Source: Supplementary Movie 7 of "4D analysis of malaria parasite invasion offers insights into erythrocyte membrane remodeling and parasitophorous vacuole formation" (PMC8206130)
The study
The authors use lattice light-sheet microscopy to film Plasmodium falciparum (3D7) merozoites meeting living human erythrocytes in 3D over time, and follow the host membrane during invasion.

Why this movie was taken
It belongs to experiments with known invasion inhibitors added to the imaging medium: R1 peptide (100 µg/mL), which blocks tight junction formation between parasite and host, or cytochalasin D (1 µg/mL), which blocks actin polymerization for the parasite motor. Cyan is the parasite (MitoTracker Deep Red, a mitochondrial dye); magenta is the erythrocyte membrane (Di-4-ANEPPDHQ); yellow is the calcium reporter Fluo-4 AM loaded into erythrocytes. The file opens with a title card giving the colours; the order and layout of the two treatments are not known for certain. Views are 3D renderings. The paper gives about 2.8 s per volume for its calcium imaging; a clock is printed in the frames, and the last frame has a 3 µm scale bar.

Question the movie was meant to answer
What happens to the erythrocyte membrane, at the parasite contact site and over the whole cell, when each inhibitor is present?

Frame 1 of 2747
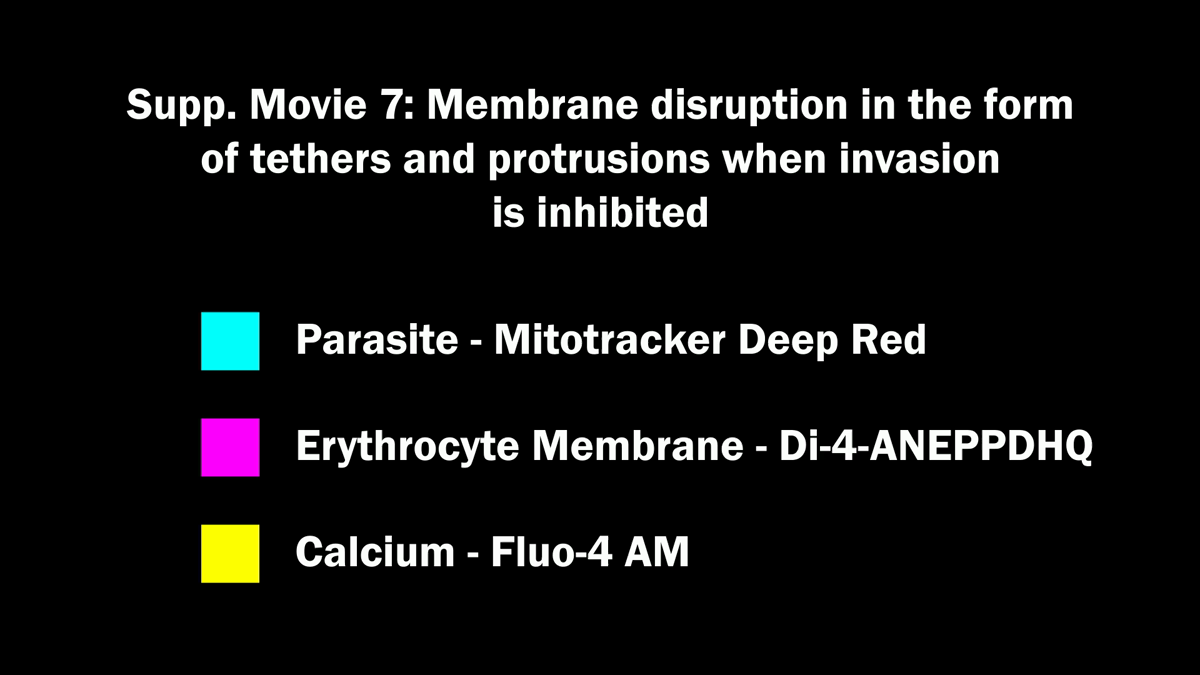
A Plasmodium falciparum merozoite has only minutes outside a host cell, and it must get into an erythrocyte that cannot engulf it. From other work, it first adheres and deforms the erythrocyte, then turns its apical end to the membrane and secretes its rhoptries and micronemes. The parasite inserts RON2 into the host membrane as a receptor for its own surface AMA1, and this pairing builds the tight junction. An actin-myosin motor then drives the parasite through the junction while host membrane, with parasite lipid, becomes the parasitophorous vacuole.

The two inhibitors cut this sequence at different points. R1 occupies AMA1, so the junction cannot form, while cytochalasin D stops actin polymerization and leaves an attached parasite without its drive. Any host membrane change that persists must therefore arise without completed entry, perhaps from adhesion, secreted material or calcium entry. MitoTracker locates the parasite, Di-4-ANEPPDHQ outlines the host membrane, and Fluo-4 reports calcium inside the erythrocyte.

No cells are in view yet; this title card only names the three markers and announces tethers and protrusions under inhibition. The state of the cells, and which inhibitor comes first, remain to be seen.

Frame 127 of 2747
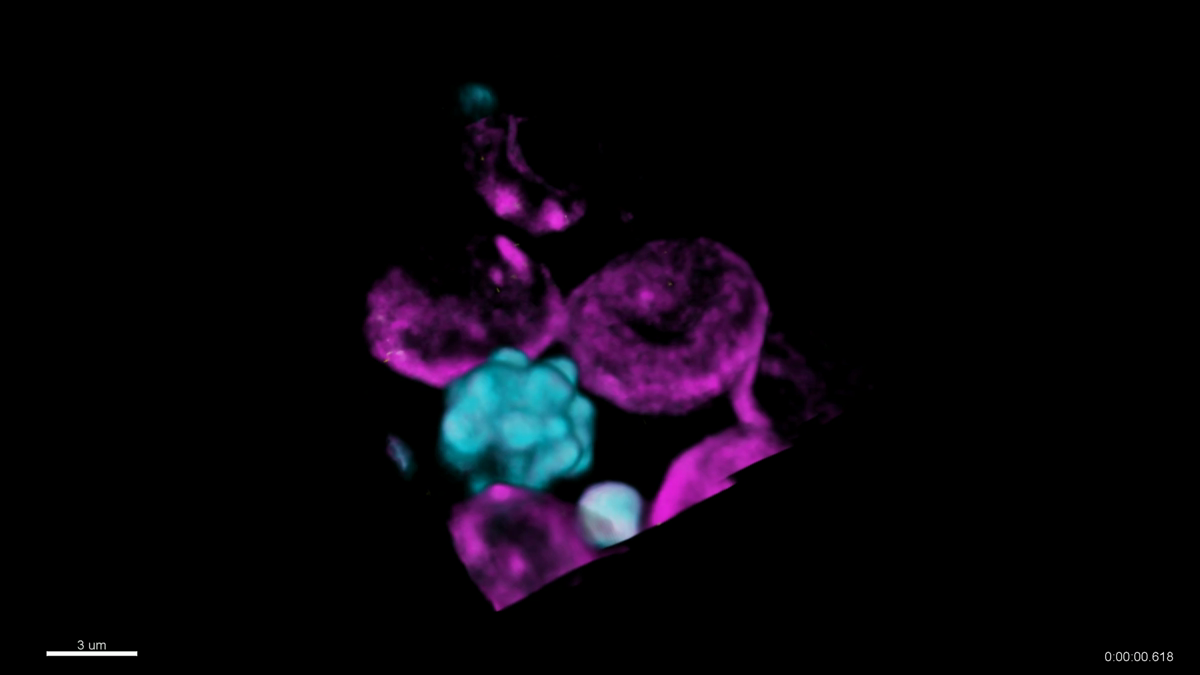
A mature schizont sits among erythrocytes in R1, so the junction block comes first. Its MitoTracker-labelled body is about 5 µm across and divided into rounded lobes a little over 1 µm wide, the size of merozoites. They are still packed together, so dispersal has not begun. No Di-4-ANEPPDHQ outline surrounds the cluster, but its host membrane may simply be unlabelled, so that absence cannot show whether it has ruptured. R1 targets AMA1 and should leave egress free to proceed, delivering merozoites straight onto the neighbours touching the cluster.

This is the starting state, 0.6 s on the clock. One neighbour keeps a biconcave dimple, and Fluo-4 shows only scattered specks, with no broad calcium rise. A narrow membrane band already links that cell to another erythrocyte; without a merozoite there, it is probably a contact or cell edge rather than a parasite-induced tether. A separate 2 µm body carries both parasite and membrane dye, and its identity is uncertain.

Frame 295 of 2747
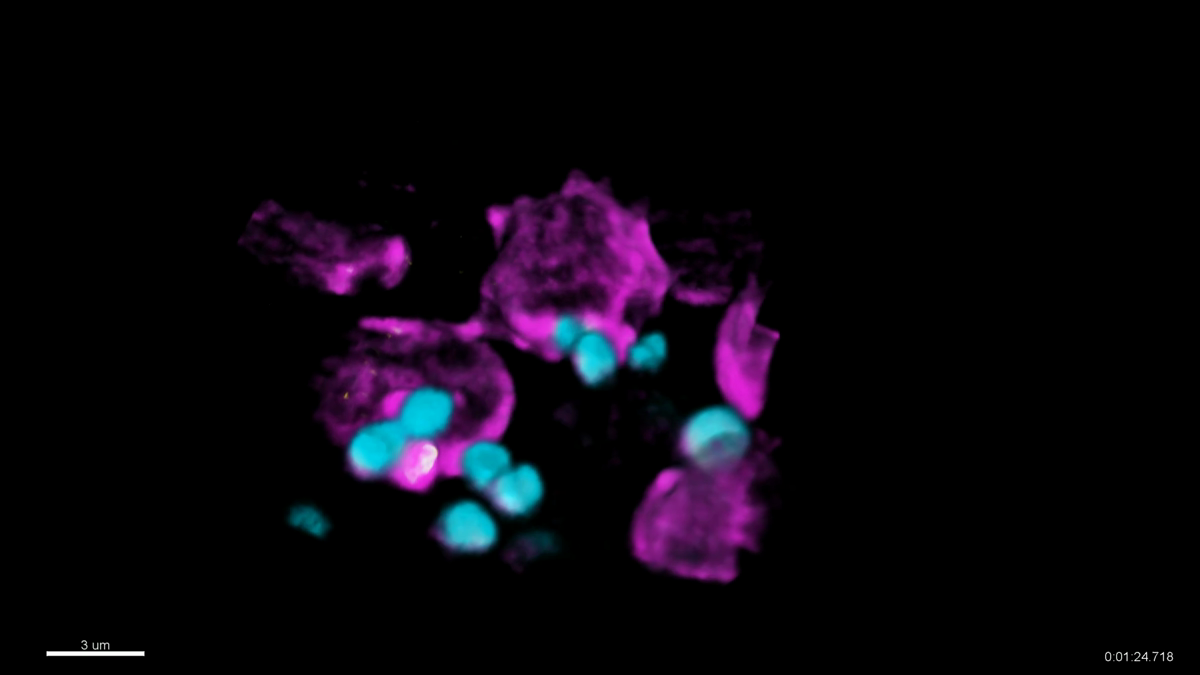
R1 leaves egress intact. The schizont swells slightly and is still packed at 15 s, but by 18 s it has opened into a ring of separate merozoites, and by 20 s these lie scattered among and on the neighbouring erythrocytes. That abrupt release fits stored pressure and rupture of the enclosing membranes rather than gradual detachment. Merozoites then stay against two hosts, so adhesion does not need the AMA1-RON2 junction. None is clearly enclosed.

At 35 s small Fluo-4 spots flash where merozoites touch both hosts, for one time point and without spreading. This is probably apical secretion: in other work a punctate Fluo-4 signal still appears about 13 s after contact in R1 and precedes crenation (PMC4344246). Membrane dye then gathers beside the parasites, as a knob on one host by 45 s.

The other host, rounded until about 1:10, is lobed by 1:17 and spiked by 1:25: echinocytosis about a minute after release and about 40 s after its own Fluo-4 spot. Secreted rhoptry material is a plausible trigger, since crenation survives R1 elsewhere (PMC4344246). The first host flashes again at 1:10, yet stays uncrenated, so a local signal is not sufficient.

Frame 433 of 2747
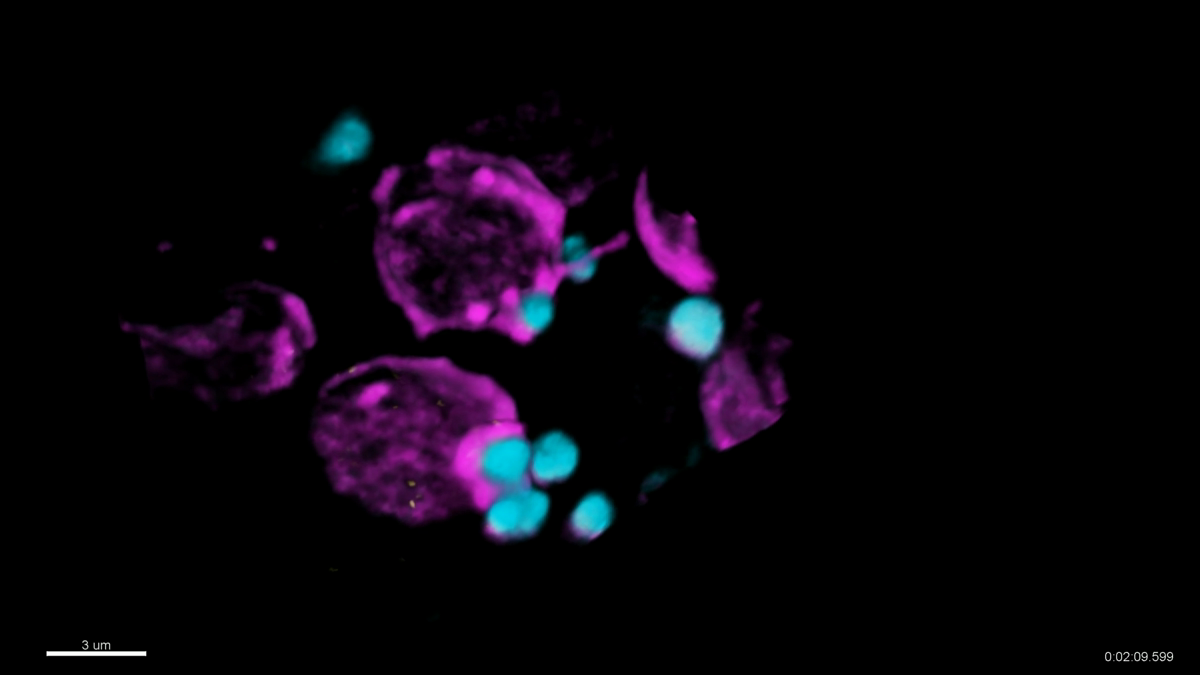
The R1-blocked merozoites still hold and reshape host membrane but do not get inside. On the crenated erythrocyte, a Di-4-ANEPPDHQ-labelled patch appears beyond an attached merozoite at about 2:00, and by 2:07 the patch is seen as a thin thread running from the host past the parasite to a small knob. This is probably a tether: membrane pulled out, perhaps by lipid adhering to secreted apical material, as the parasite drifts. Another merozoite comes free near this host by 1:35, so attachment can be lost.

That cell's spikes become blunter by about 2:00, suggesting partial recovery, although the later turn of the view limits comparison. Knobs persist beside its contacts.

The uncrenated host keeps a thick membrane collar against one merozoite, which remains exposed: local remodelling without visible internalization. Fluo-4 shows only intermittent spots there, again without a sustained whole-cell rise. The two hosts also separate, favouring a simple contact for their original link.

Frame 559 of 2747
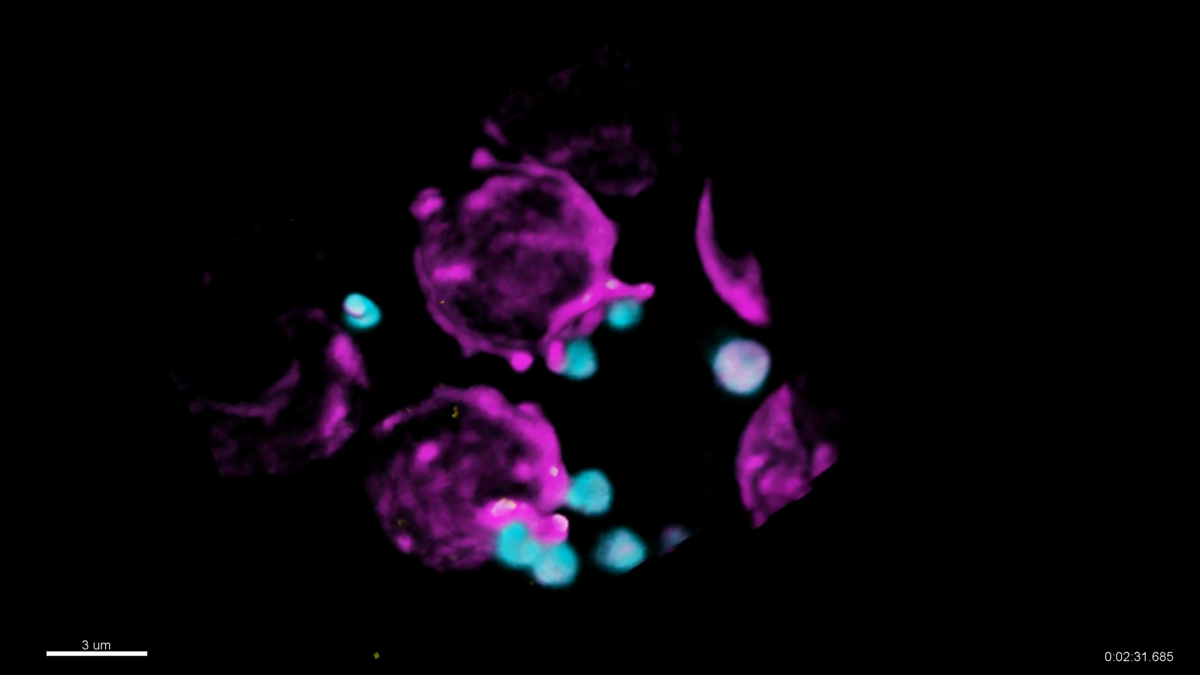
The R1-blocked merozoites keep pulling host membrane outward without gaining entry, and the pulled membrane proves mobile. On the formerly crenated erythrocyte, the tether reaches past its merozoite at 2:12 and by 2:13 spans roughly 3.5 µm to a neighbouring erythrocyte's edge, though overlap in depth could mimic contact. By 2:24 its swollen tip is clear of that neighbour while the strand is still long, so any hold there has been lost. At 2:27 it is a short, thick fold beside the parasite, and at 2:32 a stub with a knobbed tip. The tube may have recoiled, or may be folded or seen end-on, and these views cannot separate the two. The merozoite stays close to this host.

On the other host, the collar seen earlier resolves as the view turns into rounded knobs up to about 1 µm across, beside the merozoites rather than around them. They are probably outward protrusions, not vacuoles. Fluo-4 marks their surfaces on and off, so any calcium change remains local. This cell's rim looks slightly bumpy but carries no spikes.

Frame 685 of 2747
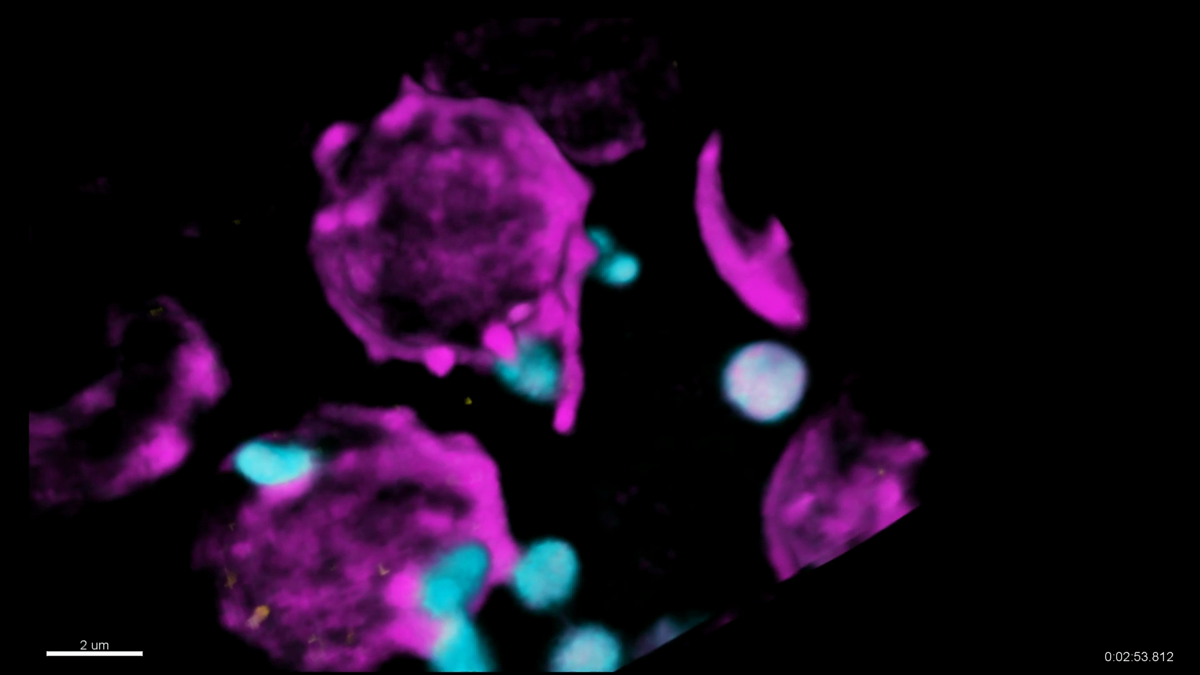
The R1-blocked merozoites remain outside, and the host membrane they drew out persists as a flexible tether without a parasite at its tip. On the formerly crenated erythrocyte, the strand hangs along the cell side at 2:37, points outward past a merozoite by 2:39 to 2:45, kinks at 2:50, and by 2:54 lies straight, with about 3 µm standing free of the cell. Swinging and bending like this, with no lasting loss of length, fit a slack membrane tube anchored at its base and moved by thermal motion or fluid.

Merozoites on the second host shuffle around the membrane knob but stay attached, suggesting a movable hold. Fluo-4 at this contact comes and goes within seconds: it is strong from 2:36 to 2:43, nearly absent at 2:44 to 2:46, bright again at 2:52, and gone at 2:54, without spreading through the cell. Repeated local calcium entry would fit, but so would dye-filled membrane moving in and out of view as the parasites shift. Meanwhile a loose merozoite drifts over that host, though overlap alone does not establish attachment.

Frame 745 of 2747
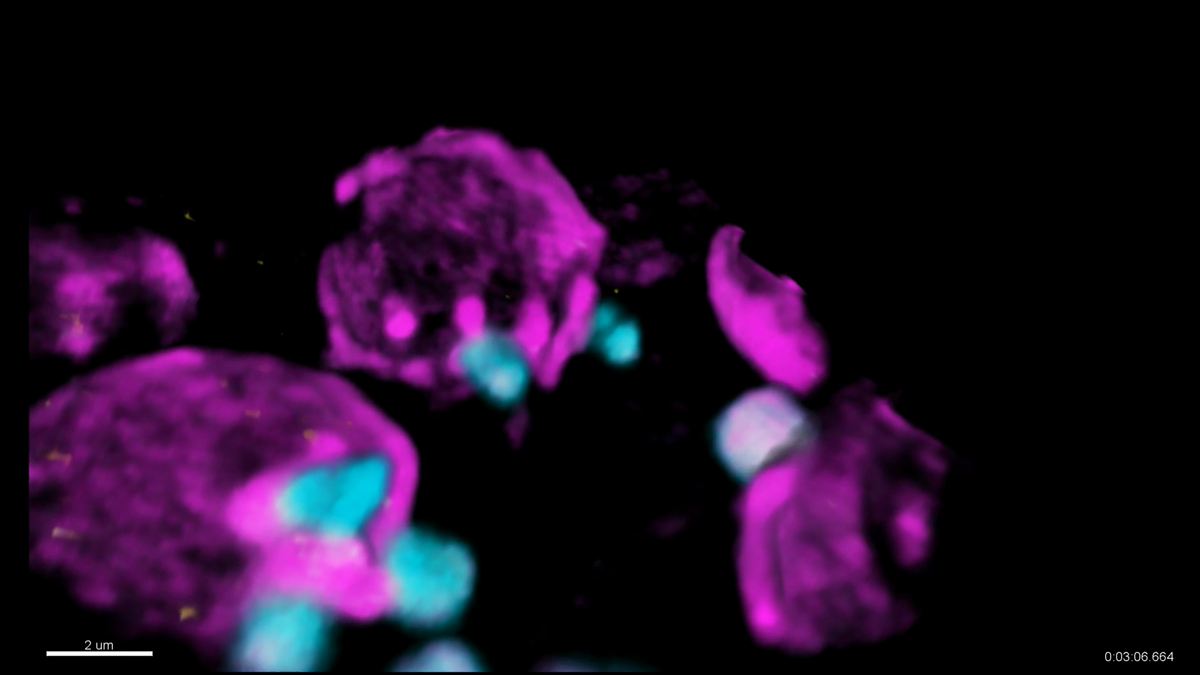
The R1-blocked contacts still produce no entry, and the host's tether keeps bending on a scale of seconds. On the formerly crenated erythrocyte, the straight strand has curled into a beaded hook by 2:56, lies across the merozoite's outer face at 3:02, and shows only a short stub by 3:04. A faint membrane patch then lies beyond the parasite, perhaps a severed tip or part of the same tube out of view. A trace of Fluo-4 at the hook at 2:56 to 2:58 could mean the tube holds erythrocyte cytosol, but it is brief.

On the second host, Fluo-4 returns at the membrane knob at 2:56 to 3:00 and then fades, so calcium there is intermittent, without whole-cell spread. Merozoites remain around this thick protrusion. The loose merozoite crosses the host's face and is gone by 3:02, so it was probably never firmly attached. This host's rim now looks smooth, so repeated contact and local Fluo-4 have not crenated it.

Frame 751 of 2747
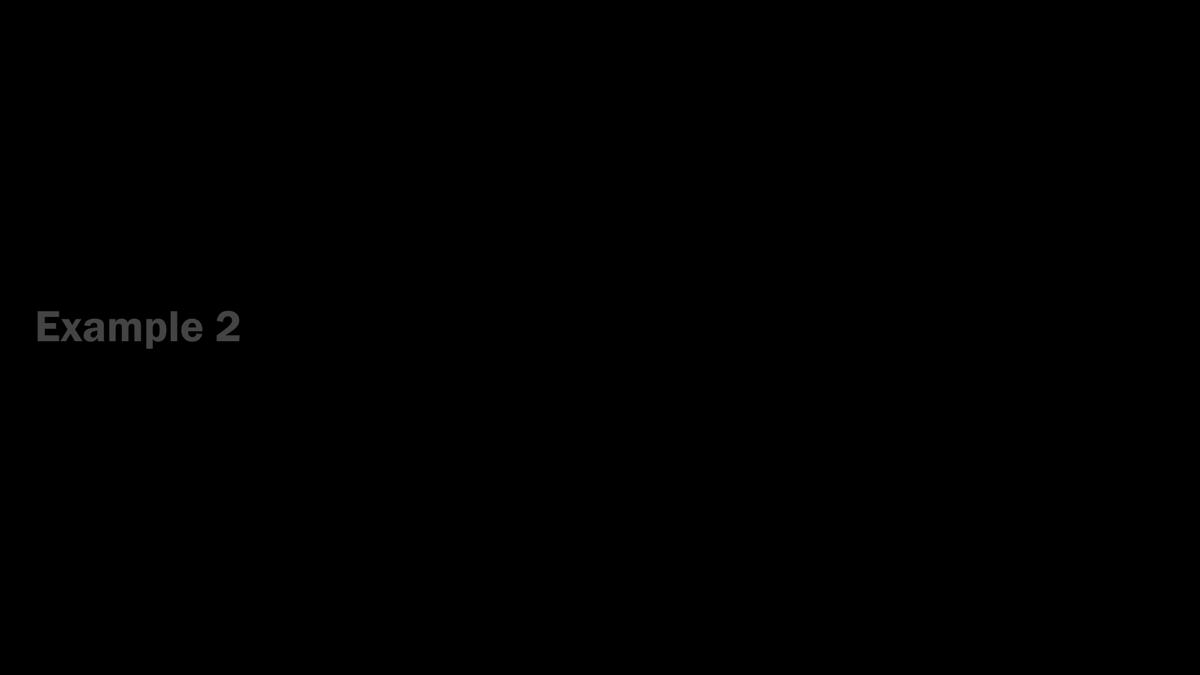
The first R1 sequence ends at 3:06 without a merozoite visibly entering, nearly three minutes after release. In other work, an unblocked merozoite spends about 10 s in pre-invasion and another 10 s entering (PMC4344246), so these parasites are probably stalled rather than slow, as expected if AMA1 cannot engage RON2.

The formerly crenated erythrocyte ends with several bright knobs about 0.5 µm wide on the side facing the parasites. Only some of these touch a merozoite, so they may be residual spikes or parasite-induced protrusions. The faint membrane patch beyond its merozoite still has no visible connection to the host, leaving severing of the tether possible but unproven. The other host keeps its thick protrusion among attached merozoites, with only scattered Fluo-4 specks.

A card now announces a second example without naming the inhibitor. It is probably another R1 case, and would test whether tethers, knobs and crenation recur in different cells.

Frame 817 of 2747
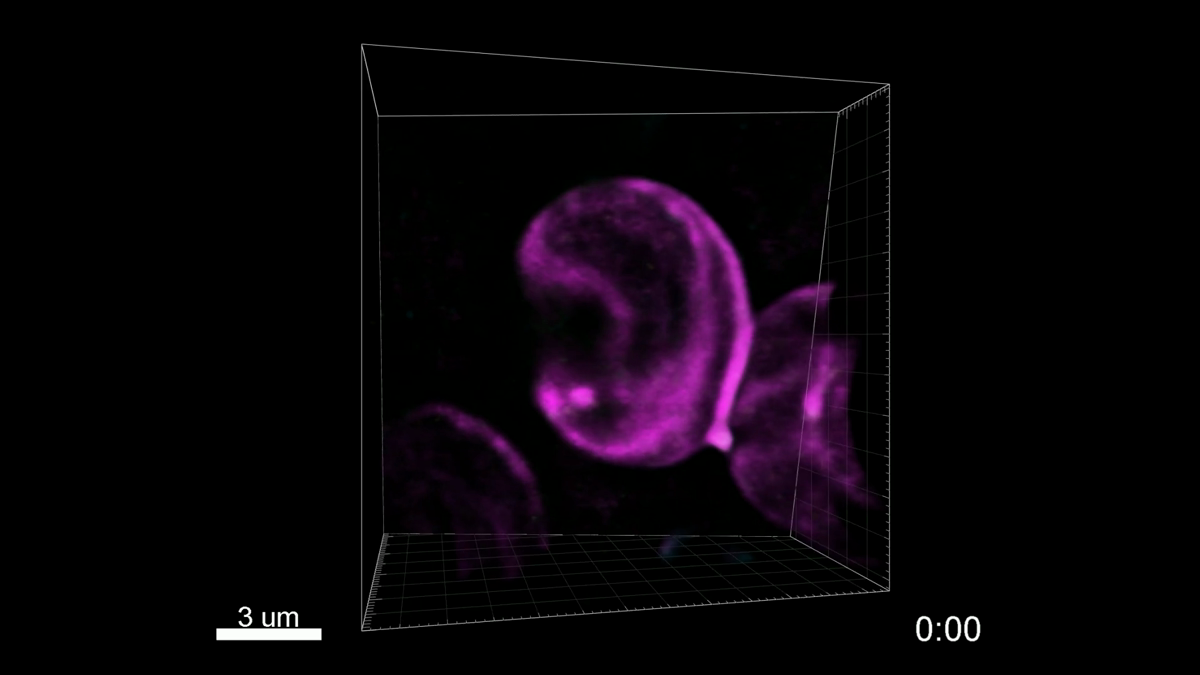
The second sequence begins with erythrocytes that appear not yet engaged by a merozoite, giving a baseline for the host membrane. The central cell, about 8 µm tall, keeps a smooth margin and a deep dimple, so its membrane skeleton still holds a normal biconcave or slightly cupped shape without crenation. Only faint MitoTracker specks lie away from it, too weak to call merozoites, and no schizont is in view. Fluo-4 shows no clear rise.

Even so, Di-4-ANEPPDHQ already marks a knob about 0.6 µm wide where this cell meets a neighbour, and two spots on its opposite rim. The knob is probably membrane pinched or overlapping at the cell-cell contact; the rim spots could be small folds or vesicles. An earlier parasite encounter cannot be excluded. Bright membrane spots alone therefore do not prove parasite action, and later protrusions need to be judged by new growth beside a merozoite. The inhibitor remains unnamed, probably R1 again.

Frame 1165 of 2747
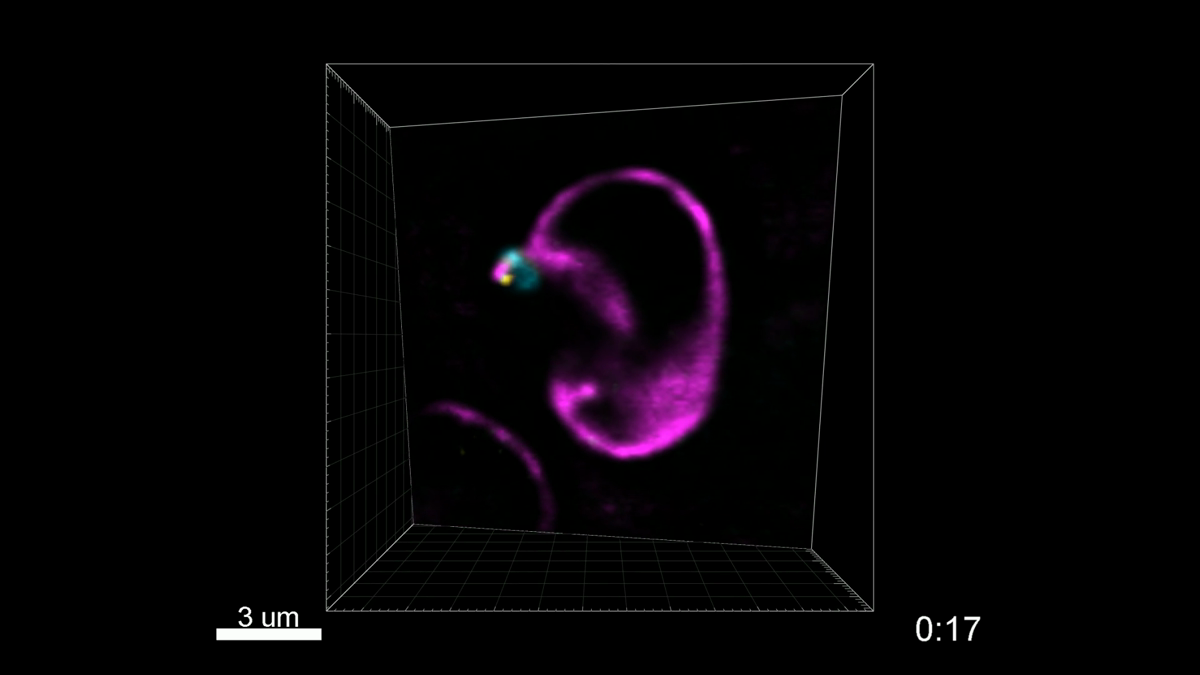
A merozoite reaches the host and draws membrane past itself within seconds, with a burst of calcium reporter at the same place, still without entering. It is absent at 0:00, approaches at 0:05 and sits against the rim of the dimple by 0:08, where the host membrane brightens slightly. At 0:11 the rim comes to a point at the contact. At 0:14 membrane appears on the parasite's outer face beside a bright Fluo-4 spot absent 3 s earlier, and by 0:17 a continuous membrane peg about 1 µm long runs alongside the parasite. This is new growth beside a merozoite, so it is stronger evidence for a parasite-induced protrusion than the knob at the cell-cell contact, which predates the encounter. Secreted apical lipid or adhesins probably pull the membrane out, with no junction required if this is again R1.

Sections through the host show the parasite outside an intact membrane with no vacuole around it. Fluo-4 dims to a smaller spot near the peg's tip while the cytosol stays dark: either local calcium, probably accompanying apical discharge, or dye trapped in the peg. The cell is not crenated. A second merozoite is nearby, unattached.

